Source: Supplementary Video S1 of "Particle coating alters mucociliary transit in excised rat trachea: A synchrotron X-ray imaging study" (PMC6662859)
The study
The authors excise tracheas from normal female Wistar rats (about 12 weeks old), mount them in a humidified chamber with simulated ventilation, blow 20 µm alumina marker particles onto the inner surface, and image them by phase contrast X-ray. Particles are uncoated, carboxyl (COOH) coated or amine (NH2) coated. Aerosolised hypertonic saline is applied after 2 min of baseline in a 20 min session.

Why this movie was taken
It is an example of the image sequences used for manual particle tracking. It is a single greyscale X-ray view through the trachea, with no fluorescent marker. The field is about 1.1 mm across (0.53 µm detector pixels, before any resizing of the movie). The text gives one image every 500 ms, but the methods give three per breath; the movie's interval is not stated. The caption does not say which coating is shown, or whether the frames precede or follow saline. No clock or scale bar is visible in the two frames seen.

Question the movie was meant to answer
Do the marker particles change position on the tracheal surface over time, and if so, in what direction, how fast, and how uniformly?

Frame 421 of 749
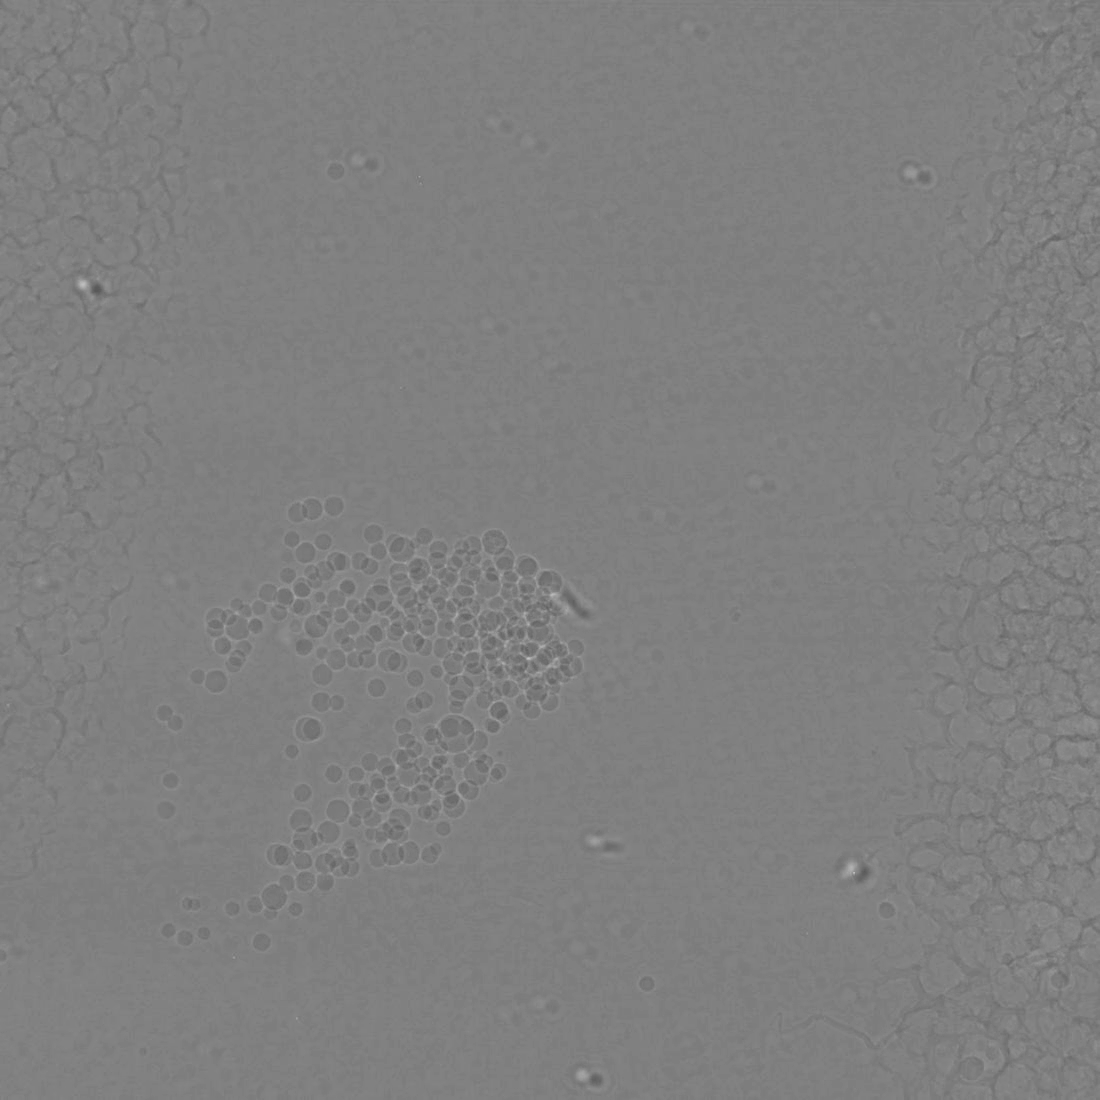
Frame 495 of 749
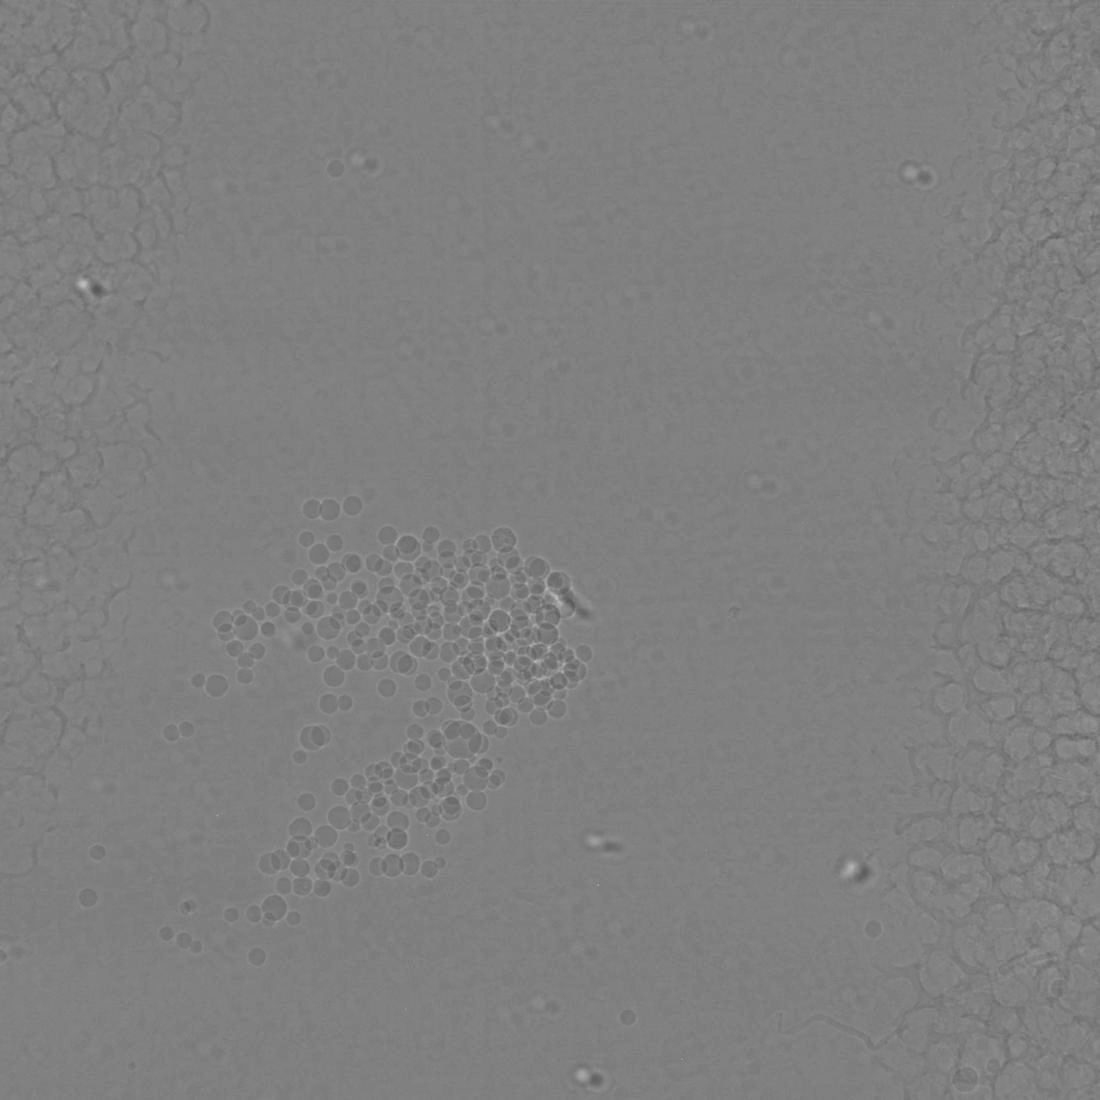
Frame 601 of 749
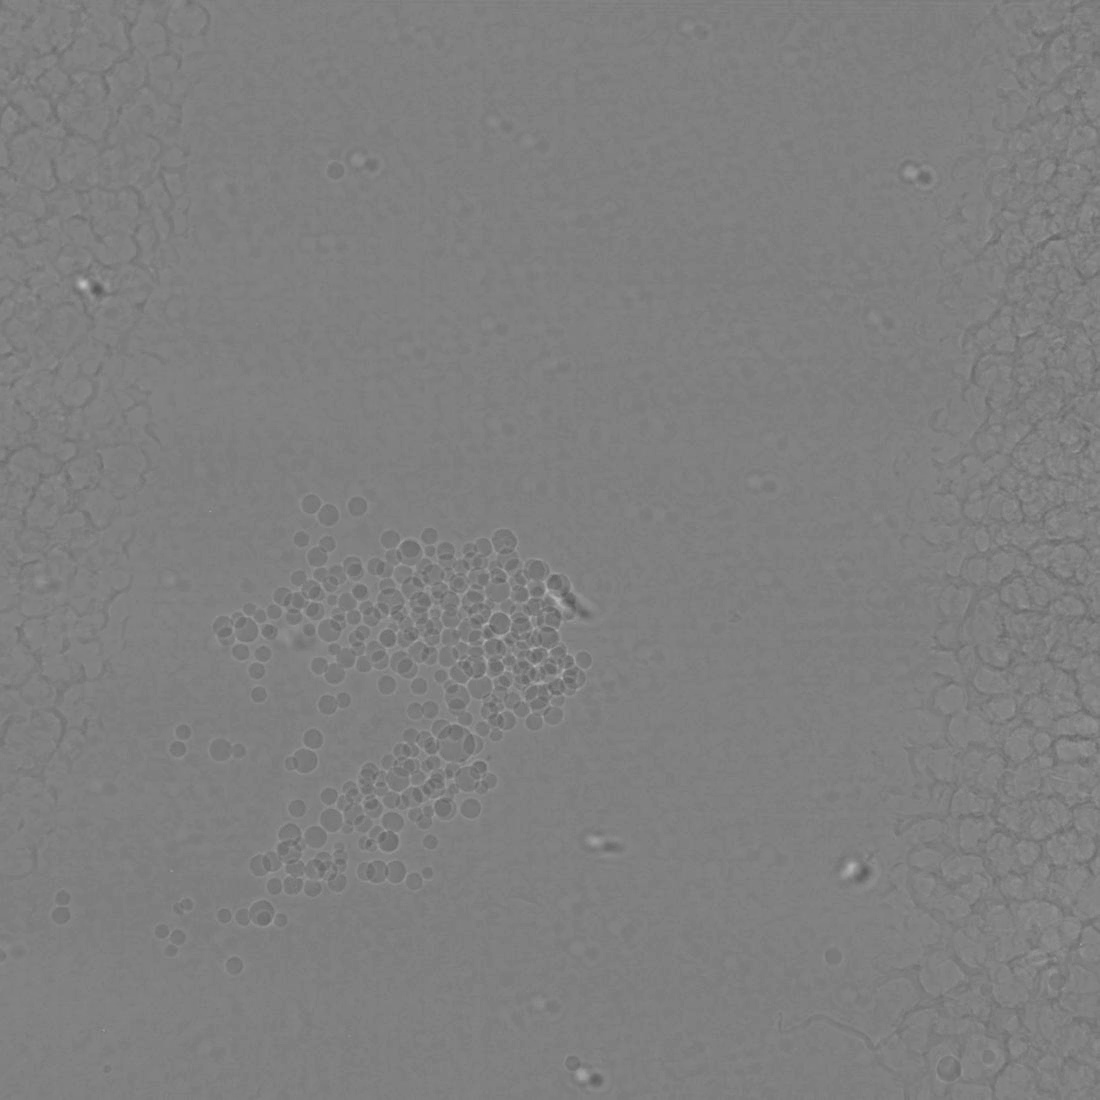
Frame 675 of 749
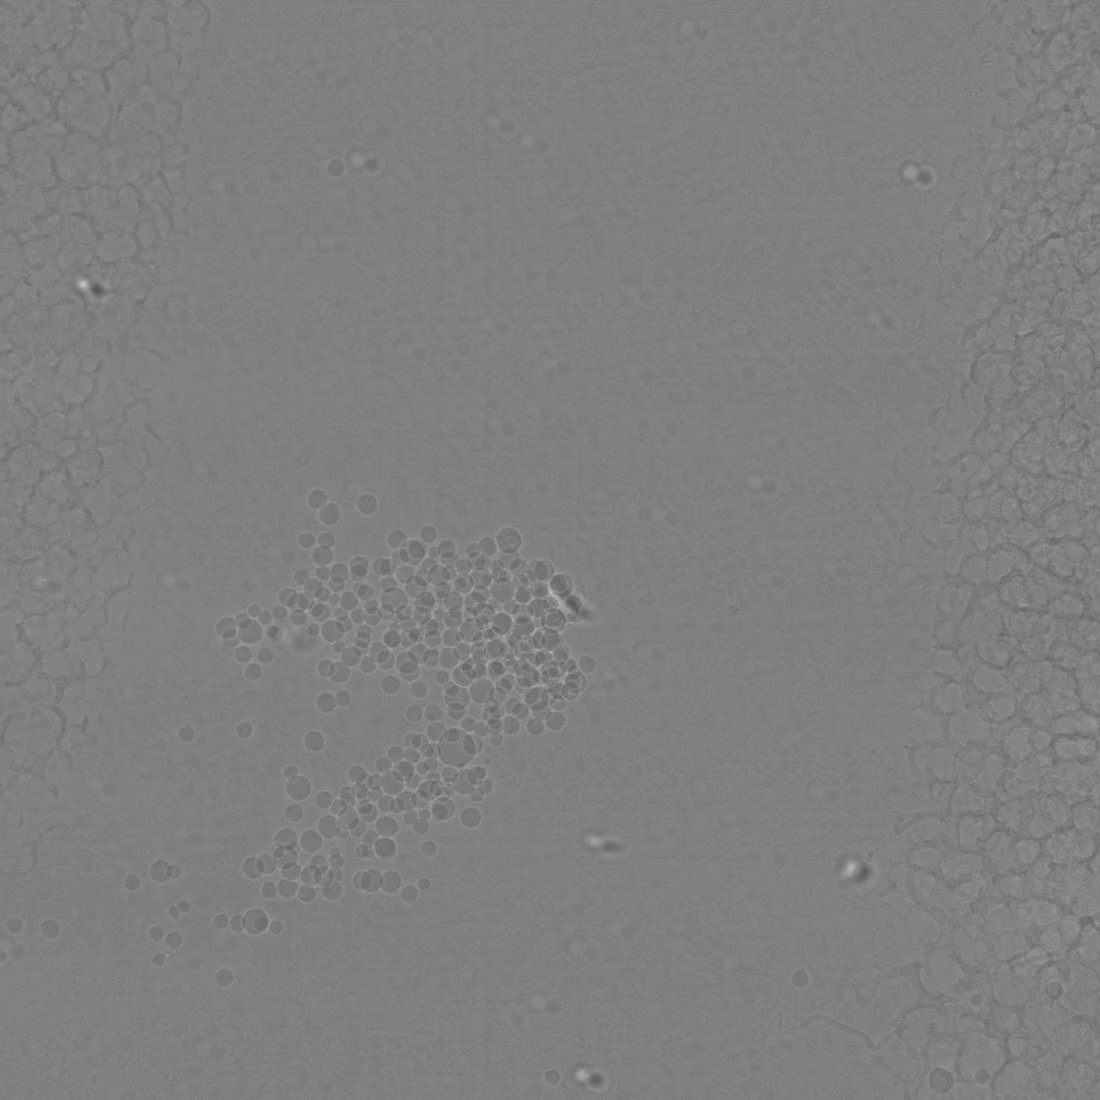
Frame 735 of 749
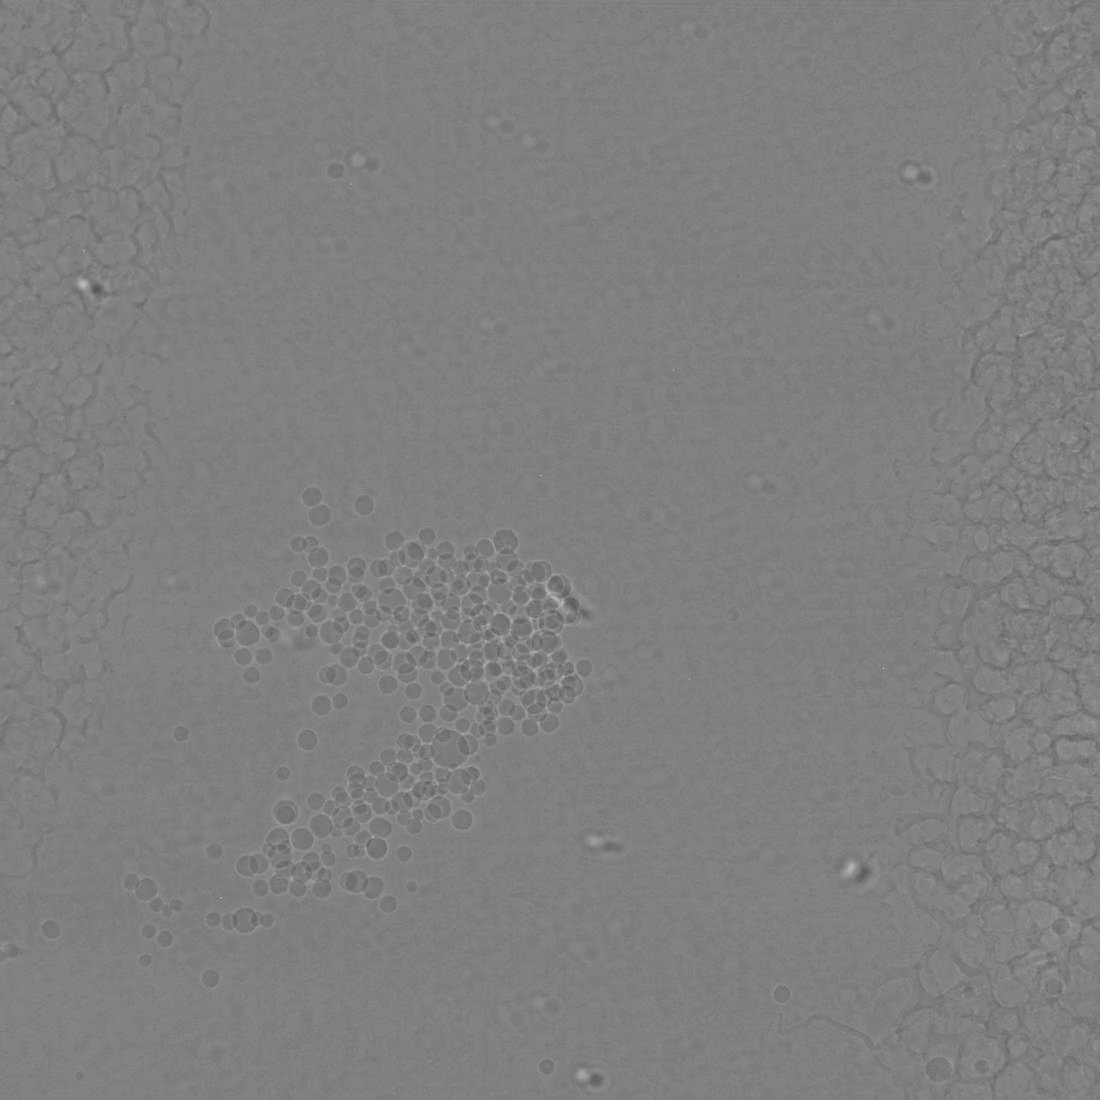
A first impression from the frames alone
Particles are mobilised one after another, working inward toward and then into the raft. Seen: particles behind the raft began the same crosswise-backward drift in an order that broadly follows their distance from it. The farthest two started about frame 421, the large particle with its small neighbour about 588, a nearer single about 675, and a large particle in the lower arm about 714-735. Read roughly from the contact sheets, the start position moved inward by about 120 µm in about 20 exposures. One exception is clear: a touching single behind this front left late, and its partner still held at the end. Inference: a boundary of loosened mucus, spreading liquid or recruited ciliary drive may be advancing and beginning to erode the raft. The notes described separate starts but not a spatial order. With so few particles, chance ordering is possible.

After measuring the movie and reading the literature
Stragglers break loose one by one behind raft
Behind a slowing raft of marker beads on one rat windpipe, six beads let go in four separate events and slid down and backward, but eight neighbours stayed put and a far-to-near order of release is not statistically secure.

The claimed inward order of release did not pass its tests: four release events give an exact p of 0.17, and including the eight beads that never moved gives p=0.18. There is one movie, no known saline time and no way here to test attachment or ciliary beating.

What is seen: a raft of marker beads enters the field of an excised rat trachea, slows, and stragglers behind it start moving at separate times. The file holds 50 real exposures, and the tissue shifts by only 1-2 px with breathing. Of 15 beads listed behind the raft and in its notch, six descended quickly in four events, one slid slowly and eight stayed. Two beads began at frames ~391-421, a large bead with a small neighbour at ~541-601, one member of a touching pair at ~601-645 and another single at ~631-675. Its touching partner never left. Fast beads were quickest at mid-height (median 36 px per exposure) and nearly stalled lower down.

The touching bead lay far out but left after a nearer one. Adding the large bead beside the lower arm gives p=0.04 or 0.34, depending on whether its late speed-up or first slow separation counts; it separates by about frames 511-541, not 714-735. Treating paired beads as independent gives p=0.009, which I do not trust. Nor was frame 421 the beginning: two stragglers had already turned back and left.

At exposure 20 a jolt threw the raft left. Afterwards its upper part crept right at a fading speed while the lower arm and tail drifted left as a block. No erosion of the raft is visible.

I favour individual release of loosely held beads into a backward surface flow (about 50%; the mechanism is untested). Several measurements speak against parts of this. Only one of four fast events coincides with the reversal of the lower arm. Early backward drift was seen below the later lane, not in it. Two revisited spots carried beads at 4-9 px per exposure early and 35-44 later, which a fixed flow does not explain, although two beads began at the same place 16 exposures apart. A widening flow, or gravity on what seems a horizontal trachea, remains possible; larger beads did not move faster.

The source paper reports uneven motion due to local mucus and ciliation, without onset order (all seven figures viewed). Favoured tracts and attachment/detachment are in print. What remains new is one small example.

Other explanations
1. Advancing boundary of loosened mucus, saline or ciliary recruitment (about 20%). For: both revisited spots were slow early and fast later; rho is positive in every version; p=0.04 in one version and 0.009 with beads treated as independent. Against: E out of order; F, J and I2 left unmoved behind such a boundary; B and E begin at the same place 16 exposures apart; I starts early and slowly; p=0.17, 0.34 and 0.18 in the other versions. Raft erosion is not seen: the lower arm drifts as a block at about 1 px/exp and I slides from the notch onto it.
2. Chance order among four or five independent releases: not excluded (p=0.17), and compatible with the best reading.
3. Gravity slide on a wet wall (about 20%). For: descents are mainly downward, and the trachea appears mounted horizontally across the beam (Fig 7), so image-down may be true down (inference). Against: speed does not grow with size: E (radius 7.5 px) and H (7) reach 44 and 35 px/exp, I (11.5) only 8.5; C (10.5) and small D (6.25) travel together; motion is also leftward. Not excluded as a contribution.
4. Artefact (under 5%): breathing shifts are 1-2 px against steps of 25-75 px.

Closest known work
Nearest opened: PMC5434541 (passages): excised pig and sheep trachea, same X-ray method; beads aggregate into strings and move in favoured tracts; aggregates move at similar speed. Same: lanes and grouping. Differs: larger beads; sequential release not in the passages read. 
PMC6662859 (source, opened): heterogeneous speed, direction and sticking; no order of starts. 
PMC8620232 (opened in passages): mucus bundles move intermittently and across the liquid flow by attachment/detachment; after tilting, some beads drift down with gravity while others go up. Differs: pig, visible mucus. 
PMC13345036 (opened in passages): a metal ball starts to move after a lag once strands and nanoparticles gather on it. Differs: one object, no spatial order. 
PMC5799192 (opened in passages): clockwise, counterclockwise and linear mucus flows side by side over patterned cilia in human cultures. Differs: cultures. 
PMC10396310 (abstract only): calcium wave spreading over tracheal epithelium; a conceivable front, not shown here.
Left as new: only a bead-by-bead record of four staggered releases behind one stalled raft in one rat trachea.

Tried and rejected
Automatic linking worked in the raft but not for fast stragglers (steps up to 75 px), so these were picked by hand, not blinded. Low onset thresholds (3-6 px/exp) mark A, B, E, F and/or I as starting right after the jolt because they catch post-jolt recovery, so the order depends on the threshold. A purely fixed flow lane fails at 2 revisited spots, though B and E share a start place. Size-dependent sedimentation does not fit. Block matching for the lower arm and tail was poorly correlated before exp 20 (about 0.2-0.7), so only later values are used. Time per exposure is uncertain: 0.5 s in the text, three images per 1 s breath in Methods. Not possible: replicate movie, known saline time, direct test of attachment or ciliary beating.

